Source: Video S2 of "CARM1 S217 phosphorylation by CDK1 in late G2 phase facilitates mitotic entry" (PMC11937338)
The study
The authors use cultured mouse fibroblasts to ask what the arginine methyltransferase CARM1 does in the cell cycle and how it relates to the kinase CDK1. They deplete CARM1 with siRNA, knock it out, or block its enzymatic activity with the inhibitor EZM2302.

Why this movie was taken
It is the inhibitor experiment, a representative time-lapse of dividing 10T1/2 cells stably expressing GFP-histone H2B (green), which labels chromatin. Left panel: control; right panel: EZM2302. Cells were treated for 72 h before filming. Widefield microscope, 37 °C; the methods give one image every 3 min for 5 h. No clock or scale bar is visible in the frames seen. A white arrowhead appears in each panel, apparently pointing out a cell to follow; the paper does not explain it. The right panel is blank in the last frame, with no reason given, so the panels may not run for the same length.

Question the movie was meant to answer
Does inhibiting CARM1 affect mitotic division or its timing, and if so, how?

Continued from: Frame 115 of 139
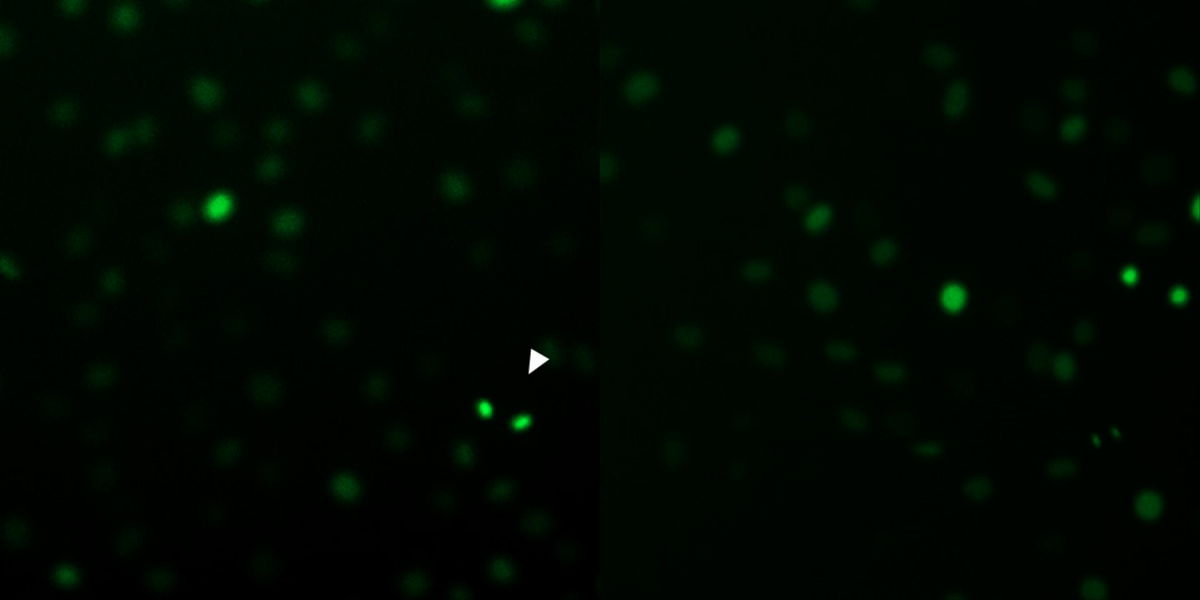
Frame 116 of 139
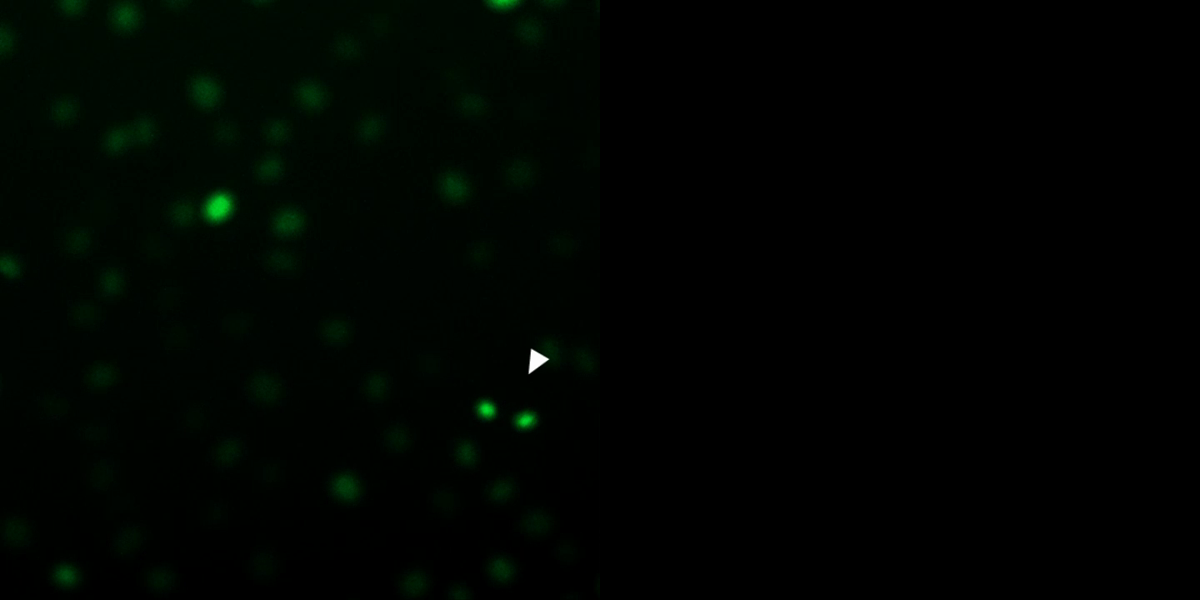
The control cell is nearing the end of segregation. Its two chromatid sets are only slightly farther apart in this step, far less than over the previous interval, while the line joining them turns a little. The sets remain compact but look rounder and dimmer. Spindle elongation is therefore probably slowing as the cell passes from late anaphase into telophase, with the daughters perhaps shifting. Clear swelling into interphase-like nuclei has not begun, and the dimming could partly be focus. The surrounding nuclei stay in interphase.

The treated record stops here: every nucleus vanishes at once, which means the clip ended, not that the cells died or lost H2B. The marked and dim treated cells were last seen with separated, still compact sets, so their nuclear re-formation cannot be judged; only the very faint pair had visibly begun it. The two marked cells can still be matched at the same age, about 21 min after their sets parted. Their chromatin is then similarly compact and dimming, but the treated sets stand about 30% farther apart. Tilt or cell size could explain that. A shorter clip could reflect faster division if both were trimmed at matched stages, but that is unknown, so its length is not timing evidence.

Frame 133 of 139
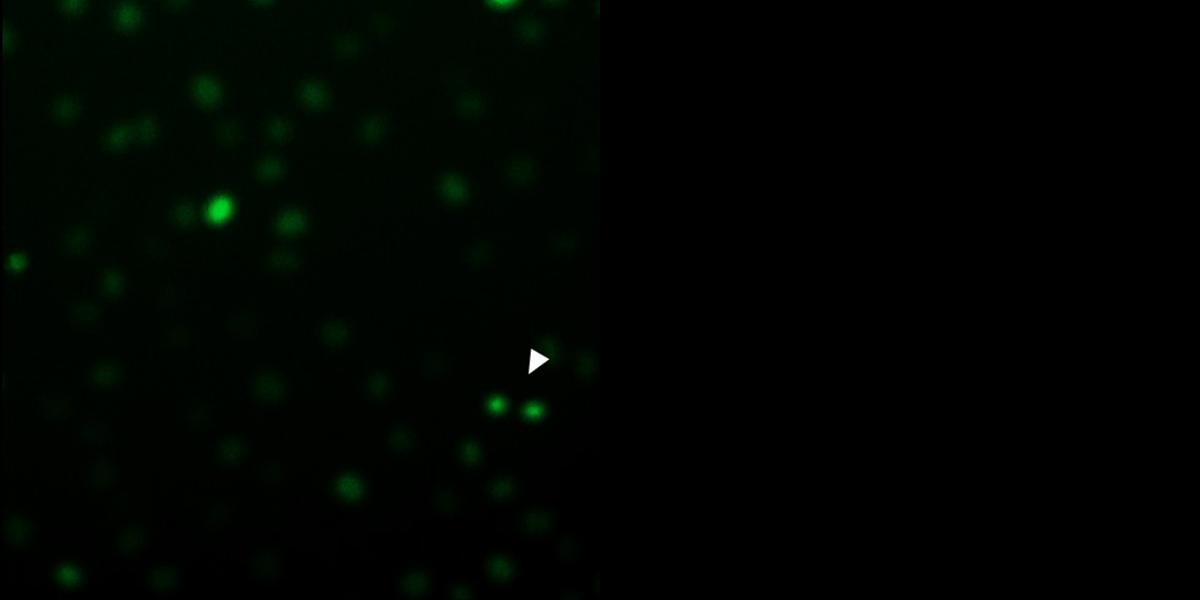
The control cell has finished pushing its chromatids apart and is in telophase. Over about two acquired images, probably 6 min, the gap between its sets holds steady, then shrinks by nearly a tenth as the pair shifts together and turns slightly. This supports the earlier reading that spindle elongation was ending. The daughters may be settling closer as they respread, perhaps still joined by an intercellular bridge, but renewed tilt could also shorten the gap, and H2B cannot show cytokinesis.

Both sets are rounder, dimmer and softer-edged, while most neighbouring nuclei look unchanged. Chromatin is therefore probably starting to loosen as CDK1 phosphorylation is reversed and envelopes re-form; focus could contribute, and interphase-sized nuclei have not returned.

At the opposite edge, another control nucleus, only partly in view before and earlier stretched into a smooth bar, has become smaller, rounder, brighter and slightly granular. It is perhaps condensing for mitosis, though apoptotic shrinkage or a turning plate is possible. With no treated images, this later exit stage cannot be compared in the marked cells; only the very faint treated pair had been followed this long after anaphase, and it had also dimmed and spread.

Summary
These fibroblasts carry H2B-GFP, which reports chromatin packing and position. In general, CDK1–cyclin B drives condensation, the spindle aligns the chromosomes, and APC/C then permits sister separation and mitotic exit; none of these is labelled. Each acquired image is held for about six frames. At 3 min per image, the control's 22 images cover about 63 min and the treated panel's 19 about 54 min (no clock confirms this).

The marked treated cell showed clear prophase at frame 14 (about 6 min), and its nucleus collapsed at frame 20, in the same image as the control's. It entered anaphase at frame 68 (33 min), the control at frame 74 (36 min). A very faint treated cell split at frame 44 (about 21 min) and was re-forming two diffuse nuclei by about frame 94. A dim treated cell held a three-armed figure from about frame 32 to 61 and separated at frame 98 (48 min). The treated record ended after frame 115; the control reached telophase by frame 133.

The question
The movie answers this partly. CARM1 inhibition did not stop three treated cells separating their chromatin into two sets, with no visible bridge or laggard, though widefield could miss thin ones. One of them also went on to nuclear re-formation.

From nuclear collapse to anaphase the marked treated cell took about 24 min and the control 27, a difference of one image. In the companion knockdown movie the marked cells took about 24 min against 30 for control, in the same direction. Slightly faster passage is therefore possible but unproven, and the dim treated cell, at roughly 33–36 min, was slower than either marked cell. Differences among treated cells exceed the difference between panels. In other work, CARM1 knockdown retained cells in G2/M after nocodazole release [PMC11884010], so the effect may depend on cell type or method. Cytokinesis is unlabelled, mitotic entry frequency was not measured, and the early end of the treated clip is not timing evidence.

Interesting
1. The marked treated cell's chromatid sets ended farther apart than the control's, by about 30% at a matched 21 min after separation. This could mean greater spindle elongation or daughter spreading, but spindle tilt or cell size could explain it. Confidence is low. Tubulin and membrane labels with 3D imaging of many cells would test it.

2. The dim treated cell held a three-armed figure for about 15 min before a two-way anaphase. It may have resolved a transient multipolar spindle, as seen in chromosomally unstable cancer cells [PMC2719800], or simply been unaligned or tilted. The shape change is fairly certain, its cause is not. Live centrosome and tubulin markers, with control counts, would distinguish these.

3. Three treated cells divided, against one control cell plus an edge nucleus that may have been condensing late. In the faintest treated cell the two halves carried similar signal, and together nearly what the parent nucleus had, so division fits far better than apoptosis. Whether mitoses are really commoner under inhibition needs counts over many fields: three against one is too few.

